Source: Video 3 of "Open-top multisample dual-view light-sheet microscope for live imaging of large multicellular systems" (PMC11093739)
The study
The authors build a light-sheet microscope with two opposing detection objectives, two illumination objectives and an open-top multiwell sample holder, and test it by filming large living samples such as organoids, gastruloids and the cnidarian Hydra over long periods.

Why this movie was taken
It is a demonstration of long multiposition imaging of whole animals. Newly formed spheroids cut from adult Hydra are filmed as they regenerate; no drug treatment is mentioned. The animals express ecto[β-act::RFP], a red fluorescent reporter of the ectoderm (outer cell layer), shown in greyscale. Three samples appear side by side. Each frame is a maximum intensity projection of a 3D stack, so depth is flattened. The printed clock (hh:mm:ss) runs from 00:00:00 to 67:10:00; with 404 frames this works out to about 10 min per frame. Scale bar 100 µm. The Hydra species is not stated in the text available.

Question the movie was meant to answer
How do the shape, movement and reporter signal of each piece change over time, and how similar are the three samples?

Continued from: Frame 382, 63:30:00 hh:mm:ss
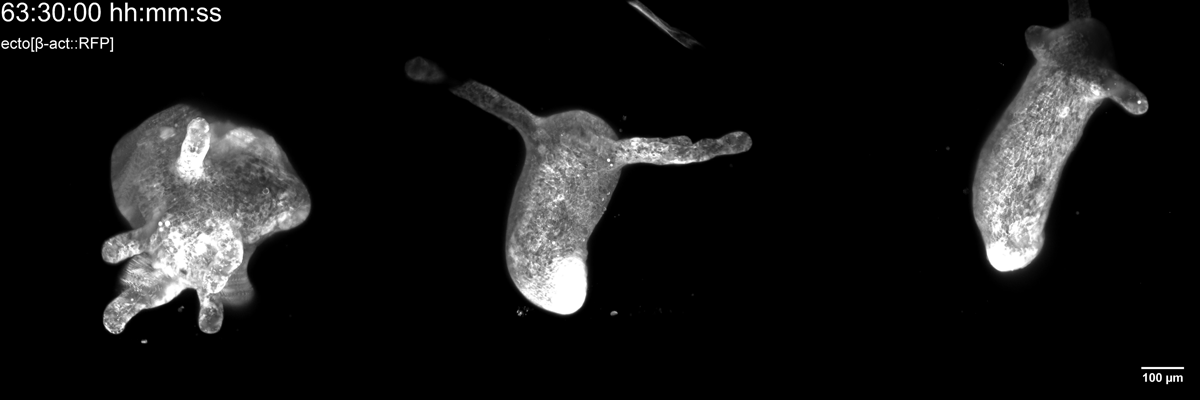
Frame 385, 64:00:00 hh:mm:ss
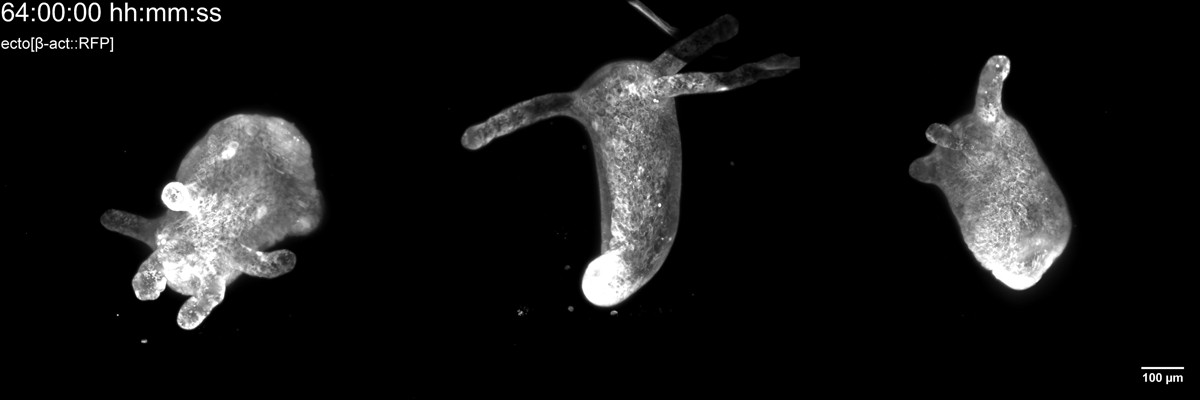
The middle and third animals run the same muscle cycle out of step, so each is probably paced by its own activity. The middle animal holds at about 450–470 µm until 63:50, then extends within ten minutes to about 600 µm as its trunk narrows, probably as endodermal circular muscle squeezes the gut fluid. Its tentacle is continuous again at 63:40, confirming that the earlier break was a scanning effect.

The third animal contracts within ten minutes from about 610 to 415 µm and broadens, then lengthens more slowly to about 470 µm. Its aboral end again shifts less than its head, still favouring a gripping foot.

The first animal stretches at 63:40, again pinching in between head and trunk, and shows one tentacle-like finger with a bright base well back on the trunk, apart from the other four. Shortening by 63:50 brings it beside them. I counted five tentacles around one head, but this one may be misplaced. It looks like the bright bud that rose first, which already sat nearer the trunk than its neighbours; overlap in projection could still mislead. Its trunk still shows no clear foot.

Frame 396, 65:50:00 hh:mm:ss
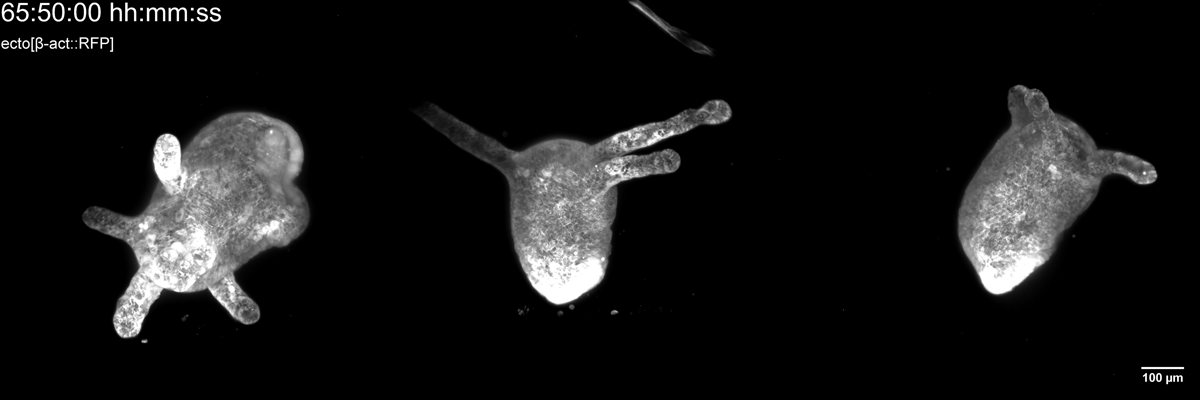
The middle and third animals keep cycling between extension and contraction, the middle one now as fast as the sampling can show. It shortens to about 480 µm at 64:10, stretches to nearly 590 µm at 64:20, is a pear-shaped 430 µm by 64:40, and reaches about 540 µm again at 64:50, probably as endodermal and ectodermal muscle alternate. Its head turns toward the viewer at 65:00, revealing a dome with a small dark pit at its tip. That is probably the mouth cone and closed mouth site, the clearest view so far, though the pit could be unlabelled cells. It partly re-extends by 65:10–65:20, then stays near 405–440 µm. At 65:10 its cap is several times brighter than the flank at the same height, so the cap belongs to the tissue and is not just the brightly recorded lower side.

The third animal lengthens to about 600 µm at 65:10, when a narrow stalk-like segment appears above its tip, then shortens by 65:30. Its head sweeps across while its aboral end stays within roughly 100 µm, again favouring a gripping foot.

In the first animal, the bright finger still emerges behind the other four at 65:10, despite rolling and reshaping of the trunk. This makes overlap a weaker explanation and supports a misplaced tentacle, but no second mouth cone is visible beside it.

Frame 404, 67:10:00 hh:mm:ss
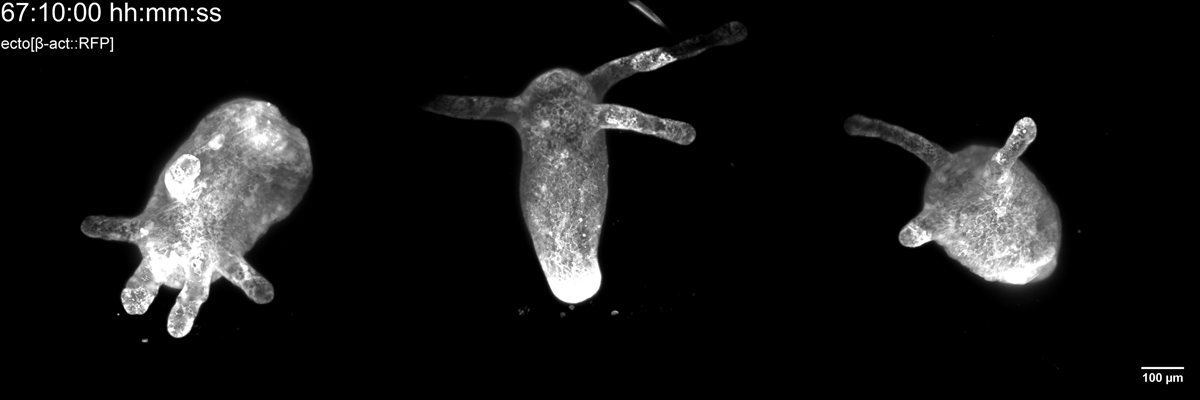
The movie ends with two small, well-polarised polyps and one animal with a head but a poorly formed trunk. The third animal extends from about 450 to over 600 µm by 66:40, then shortens to about 400 µm by 67:10, while its head sweeps around an aboral tip that moves only about 80 µm. The middle animal alternates between about 440 and 600 µm, narrowing as it lengthens, and its sharply bounded cap now wanders by a similar amount, roughly 95 µm. Both may therefore be holding on with a foot, though attachment remains unproven.

In the first animal, the bright finger stays well behind the other four tentacles through every posture, so it is probably a misplaced tentacle; no mouth cone accompanies it. The blunt knob shows again opposite the head at 66:30 and 67:00. It is probably an aboral tip that contraction hides, but it has no bright cap. All three regenerated heads, but differ in timing, tentacle arrangement and aboral form.

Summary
Each Hydra piece begins as a closed ectoderm-covered ball, probably lined by endoderm around a fluid-filled cavity. For about 30 hours, the pieces swell, shrink and bend without a recognisable head. Slow swelling ended by collapse within ten minutes fits osmotic filling and rupture. The middle piece loses 28% of its projected area after 07:10, repeats smaller saw-tooth falls about every two hours until 17:00, and loses a quarter after 30:00. The first loses 22% after 22:20 as small bodies appear beside it, and about a quarter by 29:00. No opening is seen.

Lasting polarity then emerges. Tentacle buds rise at about the same time in the first and middle pieces, between roughly 30:00 and 34:00. The third shows a persistent bright end by 42:30, a nub from 46:40 and growing tentacles by 56:20. From other work, Wnt signalling patterns the head (PMC11201823), but the ectodermal RFP cannot show it.

From about 50 hours, the middle animal, and later the third, shorten and extend reversibly along a settled axis, probably through opposing ectodermal and endodermal muscle. Both can change length by over 100 µm within ten minutes. By 67:10 these two resemble small polyps, while the first has a head on a broad trunk.

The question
The movie answers the question partly. Shape and movement are clear: all three pass from rounded balls (00:00) through variable outlines to tentacled animals (60:30, 67:10). Their sequence is similar, but the third begins its head more than ten hours after the others, body movements are not synchronised, and tentacle arrangement and aboral form also differ. Reporter signal is harder to read. The lower part of every piece is brighter than the upper part from the first frame onward, whichever end of the animal lies there, so the first animal's bright head may partly reflect its low position. The sharp aboral cap of the middle animal stands out even against tissue at the same height and is probably real. Three samples cannot establish typical variation, and ten-minute sampling misses rapid contractions and brief ruptures. Mouth opening is unproven, because animals that move during a scan leave similar dark areas.

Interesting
First, the first animal keeps a bright tentacle well behind the other four (61:50, 67:10). It appears to be the bud that rose first, already set nearer the trunk at 42:30. Head-patterning signals may have spread too far or formed a second site. I am fairly confident of its position, less of its cause. Staining for Wnt3 and a tentacle marker, plus rotating 3D views, would test this.

Second, the aboral ectoderm becomes a sharply bounded bright cap in the middle animal and a bright tip in the third. Differentiating basal disc is likely, but contraction or cell crowding could contribute. Peroxidase staining for basal disc cells and a second ectodermal reporter for normalisation would separate these.

Third, two of the pieces still show sudden large volume losses near the time their buds appear. In other Hydra spheroids, ruptures form mainly at the future head (PMC11925399), and stretching during inflation promotes the head organiser (PMC8664257). Whether these collapses occurred at the future heads cannot be told, because the pieces turn. The first piece's streaks do not settle it, since their direction varies and often crosses the later axis. Live actin imaging with marked tissue and faster sampling would show where each tear opens and whether the head forms there.

